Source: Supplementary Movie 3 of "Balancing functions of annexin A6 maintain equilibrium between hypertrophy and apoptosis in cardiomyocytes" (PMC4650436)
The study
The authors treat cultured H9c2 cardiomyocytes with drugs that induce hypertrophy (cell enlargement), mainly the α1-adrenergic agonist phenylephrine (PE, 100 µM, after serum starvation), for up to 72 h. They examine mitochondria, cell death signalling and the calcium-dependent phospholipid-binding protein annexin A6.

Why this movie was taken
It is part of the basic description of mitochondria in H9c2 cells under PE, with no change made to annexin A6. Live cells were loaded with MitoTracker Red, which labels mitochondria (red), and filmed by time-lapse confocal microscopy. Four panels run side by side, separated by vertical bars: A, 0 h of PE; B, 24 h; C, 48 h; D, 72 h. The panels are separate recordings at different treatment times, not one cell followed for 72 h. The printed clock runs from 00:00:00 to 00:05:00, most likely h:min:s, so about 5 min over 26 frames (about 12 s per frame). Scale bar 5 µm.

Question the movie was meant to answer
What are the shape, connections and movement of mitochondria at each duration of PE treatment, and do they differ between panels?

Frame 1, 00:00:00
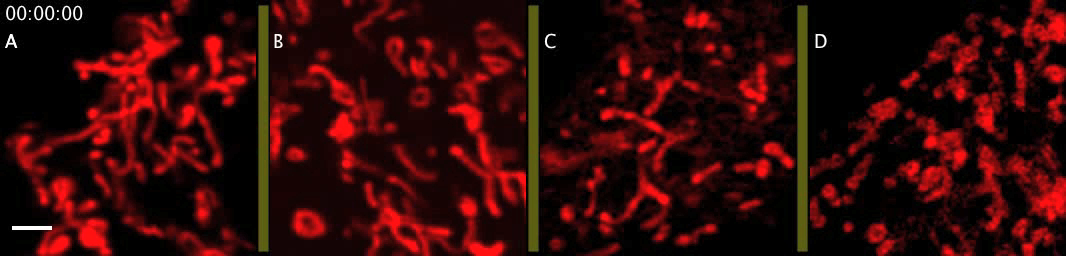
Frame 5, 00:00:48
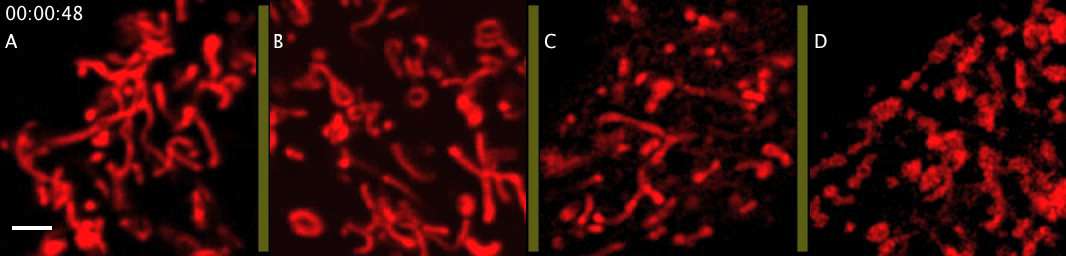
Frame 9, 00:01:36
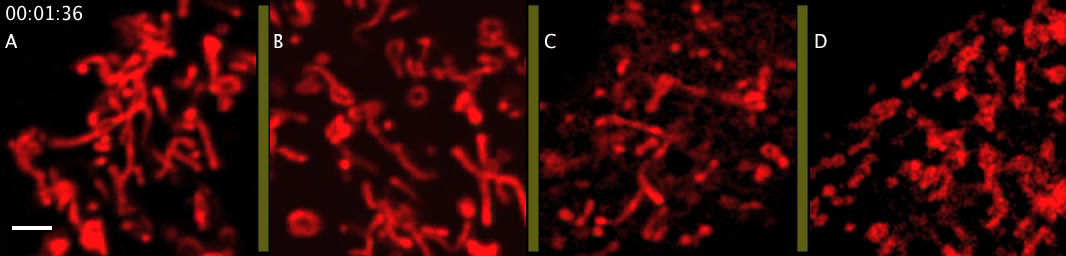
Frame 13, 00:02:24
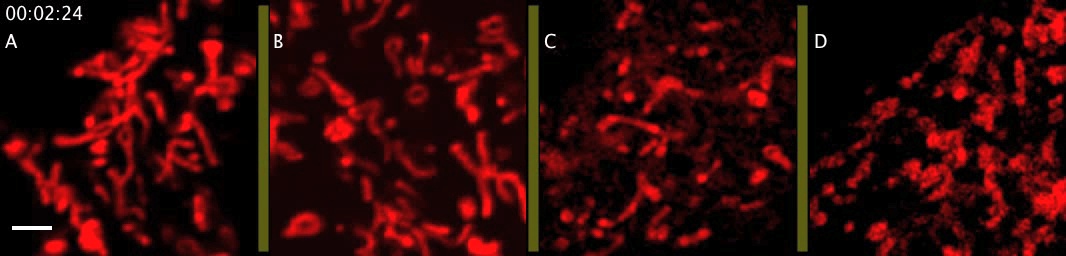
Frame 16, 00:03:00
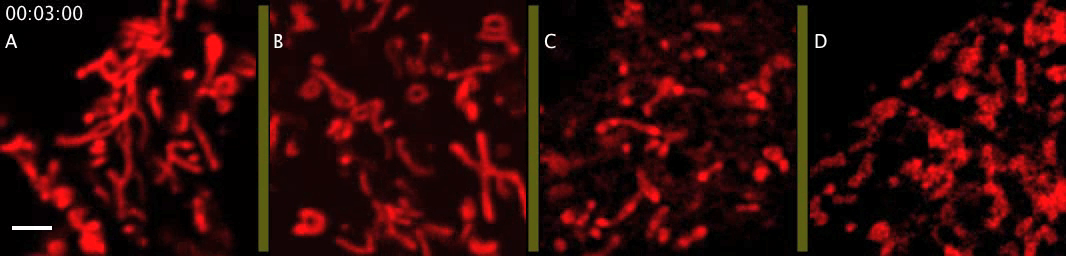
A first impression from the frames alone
The 72 h mitochondria change outline but scarcely change position. Seen: clusters reshape locally while holding their places. The earlier analysis gives a median 60 s regional shift of about 0.2 µm at 72 h against 0.4-0.5 µm in the other recordings. Inference: fragmentation may precede loss of mobility, because the 24 h cell has many separate mitochondria yet still moves. Crowding, altered microtubules, high calcium arresting motors through Miro, or energy shortage could immobilise them. One cell per time cannot establish a PE effect.

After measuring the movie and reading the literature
Mitochondria hold still in the 72 h cell
In the one cell filmed after 72 h of a hypertrophy-inducing drug, mitochondria shift about a third as far per minute as in the three single cells filmed at 0, 24 and 48 h; the authors had already described this as a loss of motility, and why it happens was not tested.

Three tests this finding needs cannot be run here: more cells per time, a starved cell of the same age without drug, and the true frame interval of each panel. What follows concerns four cells, one per time.

The first reader saw that mitochondria in the 72 h cell keep their places while changing outline. The first half is right in 1 of 1 cell at 72 h, compared with 3 of 3 others. In one minute by the printed clock a patch of mitochondria shifts by a median 0.30, 0.28 and 0.27 µm at 0, 24 and 48 h but 0.09 µm at 72 h, after drift is removed. The low value holds in all four quadrants and in five isolated mitochondria that could be followed, a small number. Known whole-frame shifts added to the 72 h frames are recovered, though non-rigid warps are underestimated. Adding the 72 h grain to the other cells does not slow them. Repeated frames, jitter and growing light damage do not explain it.

The second half needs trimming. Much of the quick change of outline at 72 h is grain. Beyond that floor, shape changes by 0.047 over 20 frames, against 0.13-0.20 in the other cells. Reshaping is reduced too, not spared.

The cause is untested. The 24 h cell shows that separate mitochondria can still travel, but unrelated cells do not make a sequence. If the 72 h recording had been taken 5 to 10 times faster, the difference would vanish; its grain would fit a faster scan, but nothing states it. Calcium acting on Miro, microtubules and energy shortage were not measured. The paper reports much cell death by 72 h (Fig 4), so a late, stressed or dying cell is the simplest reading.

The authors already point the stillness out. Their legend asks the viewer to note loss of motility across PE treatment, and Results and Discussion repeat it. Their supporting measurement is FRAP at 0 and 48 h (Fig 3f), which mainly reports how connected the mitochondrial interior is. No figure opened plots displacement. What remains is a number, and the note that 0, 24 and 48 h are about equal, so these four cells do not show a graded decline. No other movie shows unmodified cells at 72 h; Movie 4 looks nearly static at 48 h with annexin A6 reduced, but its neighbour is equally static by my measure.

Verdict: real in the pixels of one cell, already described by the authors, cause unknown. Tracking many cells per time with matched starved controls and a stated interval would settle it.

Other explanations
1. Different frame interval: one clock over four recordings. To explain the gap, D would need an interval about 5 times shorter by decorrelation or about 10 times shorter by displacement (mean 0.146 µm for D at lag 10 and for A at lag 1). For: D is grainier, as a faster scan would be; Methods give no interval for this movie. Against: nothing states it, and the two factors differ. About 15 %, not excludable.
2. A dying cell: condensed nuclei and active caspase rise by 72 h (Fig 4a,d; Fig S1F); D shows clumps and rings. No death marker in this cell. About 35 % as the nearer cause; it overlaps the main reading.
3. Long starvation or culture, or ordinary cell-to-cell variation, rather than PE: no matched control or replicate. About 35 %.
4. Fragmentation precedes arrest: in 1 of 1 cell at 24 h separate mitochondria still move (0.28 µm per 60 s), so separation alone need not stop them. A sequence in time is untested, since the cells are unrelated.
5. Calcium arrest through Miro, microtubule change, ATP shortage, crowding: plausible, none measured. The 5 isolated tracks in D (0.13 µm) weakly speak against crowding alone.
6. Drift, jitter, grain or repeated frames as the whole cause: rejected.

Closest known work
Nearest: PMC4650436 (source, opened): same movie and same claim of lost motility; what is left is only a displacement figure and the lack of a graded fall in these four cells.
PMC3544845 (opened by keyword): annexin A6 loss fragments mitochondria and lowers membrane potential; no mitochondrial motility passage found with the words searched.
PMC2670979 (opened by keyword): calcium blocks the Miro1-KIF5 link (IC50 about 1 µM) and stops mitochondria in neurons; cites similar work in a heart cell line (Saotome 2008, not opened). Same kind of arrest; different cell and stimulus, no PE.
PMC8282893 (opened by keyword): review of mitochondrial arrest in heart failure and diabetic cardiomyopathy; cites Miro1 knockdown protecting against PE hypertrophy through less fission (Conejeros 2020, not opened).
PMC6316402 (not opened, search abstract only): adrenergic, Drp1-driven fission in the heart; shape rather than displacement.

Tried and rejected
Repeated or spliced frames: none found. Drift as the cause: contrast survives correction. Insensitive tracking in D: known whole-frame shifts recovered. Grain pinning the match: adding D's grain, even doubled, to A-C does not lower their shifts. Wrong magnification: widths similar, though only panel A carries a bar. One still corner: all quadrants low. Progressive light damage in D: lag-5 correlation 0.958 and 0.957 in the two halves. Movie 4 as a replicate: shRNA cell and neighbour both 0.987-0.988 over 70 frames, so my measure does not separate them; clock ambiguous (1:24:09 at frame 100). Went against my reading: non-rigid warps are underestimated; few object tracks; 24 and 48 h not slower than 0 h. Literature searches found no independent displacement measurement in PE-treated H9c2.

